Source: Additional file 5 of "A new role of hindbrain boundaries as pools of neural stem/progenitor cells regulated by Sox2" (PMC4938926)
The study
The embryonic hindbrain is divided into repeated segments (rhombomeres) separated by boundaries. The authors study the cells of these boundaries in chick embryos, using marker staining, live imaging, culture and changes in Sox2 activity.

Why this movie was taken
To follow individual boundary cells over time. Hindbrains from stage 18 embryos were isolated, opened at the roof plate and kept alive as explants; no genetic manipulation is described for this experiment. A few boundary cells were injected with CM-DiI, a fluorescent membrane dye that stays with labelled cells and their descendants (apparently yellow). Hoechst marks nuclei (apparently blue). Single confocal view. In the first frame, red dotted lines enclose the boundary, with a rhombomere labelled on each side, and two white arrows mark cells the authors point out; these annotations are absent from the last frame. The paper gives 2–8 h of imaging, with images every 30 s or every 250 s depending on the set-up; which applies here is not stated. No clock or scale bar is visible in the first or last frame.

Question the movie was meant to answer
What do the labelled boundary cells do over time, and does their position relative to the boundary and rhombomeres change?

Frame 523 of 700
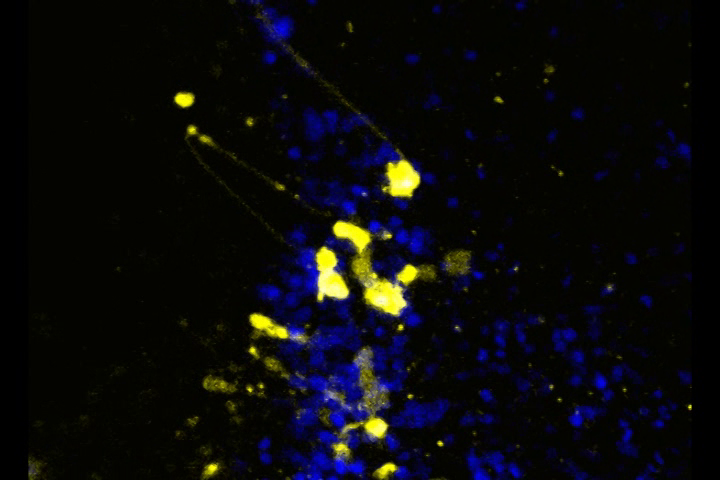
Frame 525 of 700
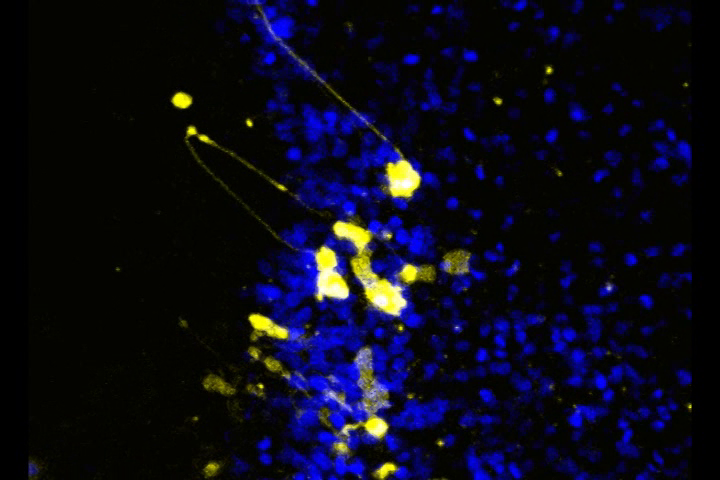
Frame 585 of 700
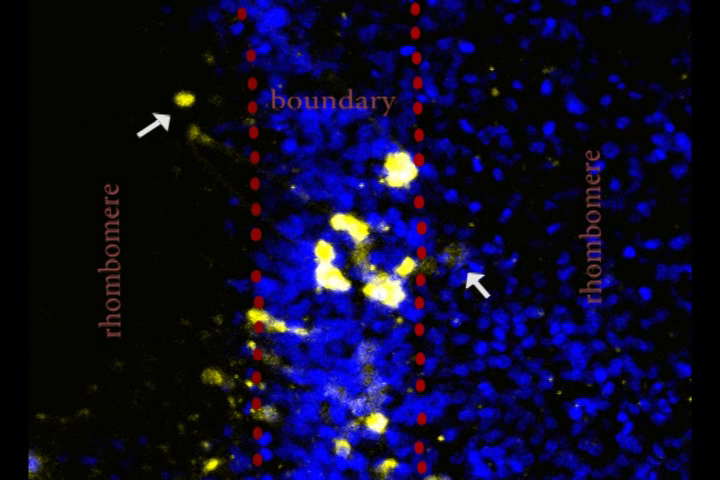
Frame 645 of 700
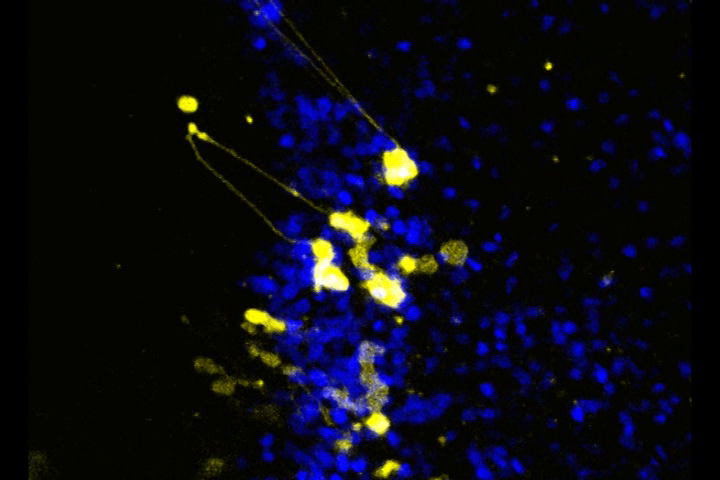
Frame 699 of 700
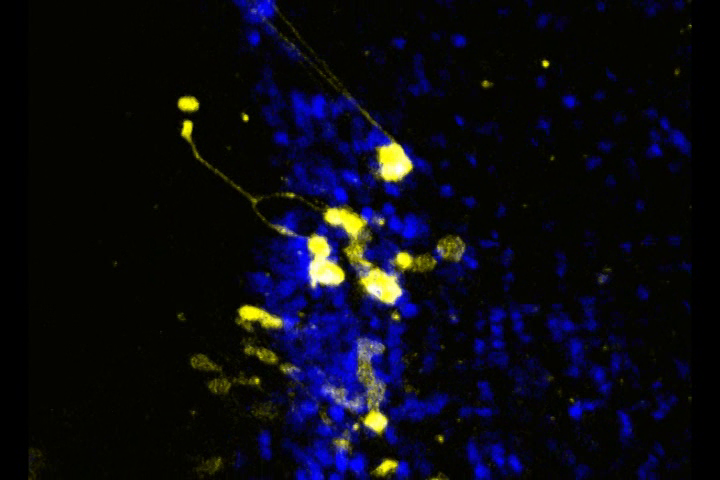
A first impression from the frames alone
Two limbs of the hairpin zip into one shaft with a stable fork whose arms lead to two different boundary cells. Seen: at 645 two separate limbs run from the bend toward the stalked cell and the short rod-shaped cell. By 659 one shaft runs from the bend to a fork with two curved arms, the old paths are empty, and the fork persists to 699. Refocusing cannot move both limbs sideways onto one path. The tissue had drifted slightly back toward the bend since about 515, which should slacken the limbs. Known: zippering of cultured axons depends on a balance of adhesion and tension. Inference: a drop in tension let adhesion win. Boundary-cell processes may therefore fasciculate across the rhombomere edge.

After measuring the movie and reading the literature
Two-stranded cell process abruptly becomes a Y
In one cultured chick hindbrain, a thin V-shaped cell extension reaching two labelled cells switched once, within one image interval (about 30 seconds), to a Y with a single stem and stayed that way; whether an anchored branch point slipped or two separate fibres stuck together could not be decided.

What could not be tested comes first. One plane, one membrane colour and ~30 s sampling cannot show whether the shaft is one strand or two, or why it formed. One test, slackening by drift, came out against the first reader's cause. Everything below concerns one event in one explant.

Seen: until file frame 647 two straight limbs run from a bright knob over the left rhombomere towards a stalked boundary cell and a short rod-shaped cell. At 649 both old paths are empty and one shaft leads to a fork. New images arrive about every five file frames, and the figure's time stamps imply 30 s per image, so the change took one interval. The shaft is bent at 649, straight from 655, and the fork is present in 11 of 11 later images. Cell bodies did not shift and label in the region changed by 0.7%, so refocusing, splicing or fibre replacement is unlikely.

The proposed cause does not hold up. The knob-to-stalked-cell span was 191 px at 515, 185 at 585-625, and had risen to 189 just before the event. Both limbs were straight in 9 of 9 clean earlier images (path/chord 1.001-1.008), while the same measure detects the bent routes afterwards (1.023-1.067).

History suggests another reading. From about 341 a side branch leaves the stalked cell's shaft; the stem beyond the fork collapses to a knob, leaving a V drawn out as the boundary moves away. The knob hardly moved from 375 to 645, as an anchored branch point would. Its sudden slip would give a fast jump to a shorter Y. Published axon zippers move at 0.3-2 um/min, while broken balance at a branch point is described as a fast shift; with a scale estimated from nuclei, this fork moved roughly 50 um in 30 s or less.

Evidence against my reading: the shaft is brighter than the brighter arm in 11 of 11 images (1.15-1.51 times), which one equal strand does not predict. Against two strands: it carries 0.70 +/- 0.08 of the arms' sum, whereas another pair in this movie keeps its sum where joined (mean ~1.05, 8 images), though that control is imperfect. Arms meet at 70-80 degrees, unlike equal fluid tubes (120) and wider than mean axon zippers (51).

The paper notes links between migrating and boundary cells and suggests post-division bridges; its series stops at 30 min with the hairpin open. Other figures opened do not show this experiment, and two other movies cannot resolve such processes. The nearest paper opened is PMC5478281. What remains new is one abrupt rearrangement of a known mechanical kind in this tissue, without a demonstrated cause or role.

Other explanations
1. Adhesive zippering of two separate processes, ~35%. For: one path, stable fork, arms leading to two labelled bodies, shaft brighter than either arm in 11 of 11 images. Against: one-interval speed; no slack in 9 of 9 images, and the upper strand must lengthen ~12%; the proposed drift slackening had ended and the span was rising (185 to 189 px); the shaft carries only 0.70 of the arms' sum, whereas the same movie's other pair keeps its sum where joined (0.85-1.23, mean ~1.05, 8 images). That control pair has unknown strand number and depth, and stretching would lower the ratio only to about 0.9, so this is moderate evidence. A snag release followed by zippering remains possible.

2. Merging of fluid membrane tubes, ~12%. For: speed, shortening, local label conserved. Against: 70-80 deg arms, not 120; shaft brighter than an arm. Physics from established knowledge; no paper found or opened.

3. Refocus, drift, splice, or a new fibre replacing two that left the plane, ~3%. Against: somata unmoved, label conserved to 0.7%, distal arms overlap the old limbs.

4. External push by debris, an unlabelled cell or flow, ~5% as the sole cause: untestable, and also possible as the trigger for the others.

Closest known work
Nearest, opened: PMC5478281 (passages): axon shafts in mouse olfactory explant cultures zipper and unzipper under adhesion/tension. Same: V to Y, stable vertex, shorter network. Differs: axons on a planar substrate, 0.3-2 um/min, mean angle 51.2 deg (IQR 34-60); here one-interval change and 70-80 deg. It also states the fast branch-point shift.
PMC8843091 (passages): retrograde zippering of a neurite in the C. elegans embryo; in vivo, neuronal, developmentally programmed.
PMC8995095 (passages): chick spinal cord neuroepithelial protrusions meet, extend along each other and do not appear to fuse; 4.7 um on average including filopodia, far shorter.
PMC6997949 (passages): review of developmental bridges and nanotubes, including chick neural crest processes of 20-100 um.
PMC4699001 (not opened, abstract only): zippering model.
Left as new: one abrupt V-to-Y change in processes of labelled hindbrain boundary cells; no match in 10 searches.

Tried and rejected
Focus/drift/splice rejected. Drift slackening as trigger: came out against, by span and straightness in 9 of 9 images with a positive control. Counting strands by brightness: intermediate, against both simple models; the within-movie control pair keeps its sum when joined but its strand number and depth are unknown, and the display may not be linear. Lower-limb trace at 605 failed (length 297); frames carrying the overlaid dotted lines were left out of a check. Knob tracking before ~375 jumped between structures and was not used. Upper pair as a repeat: suggestive only.

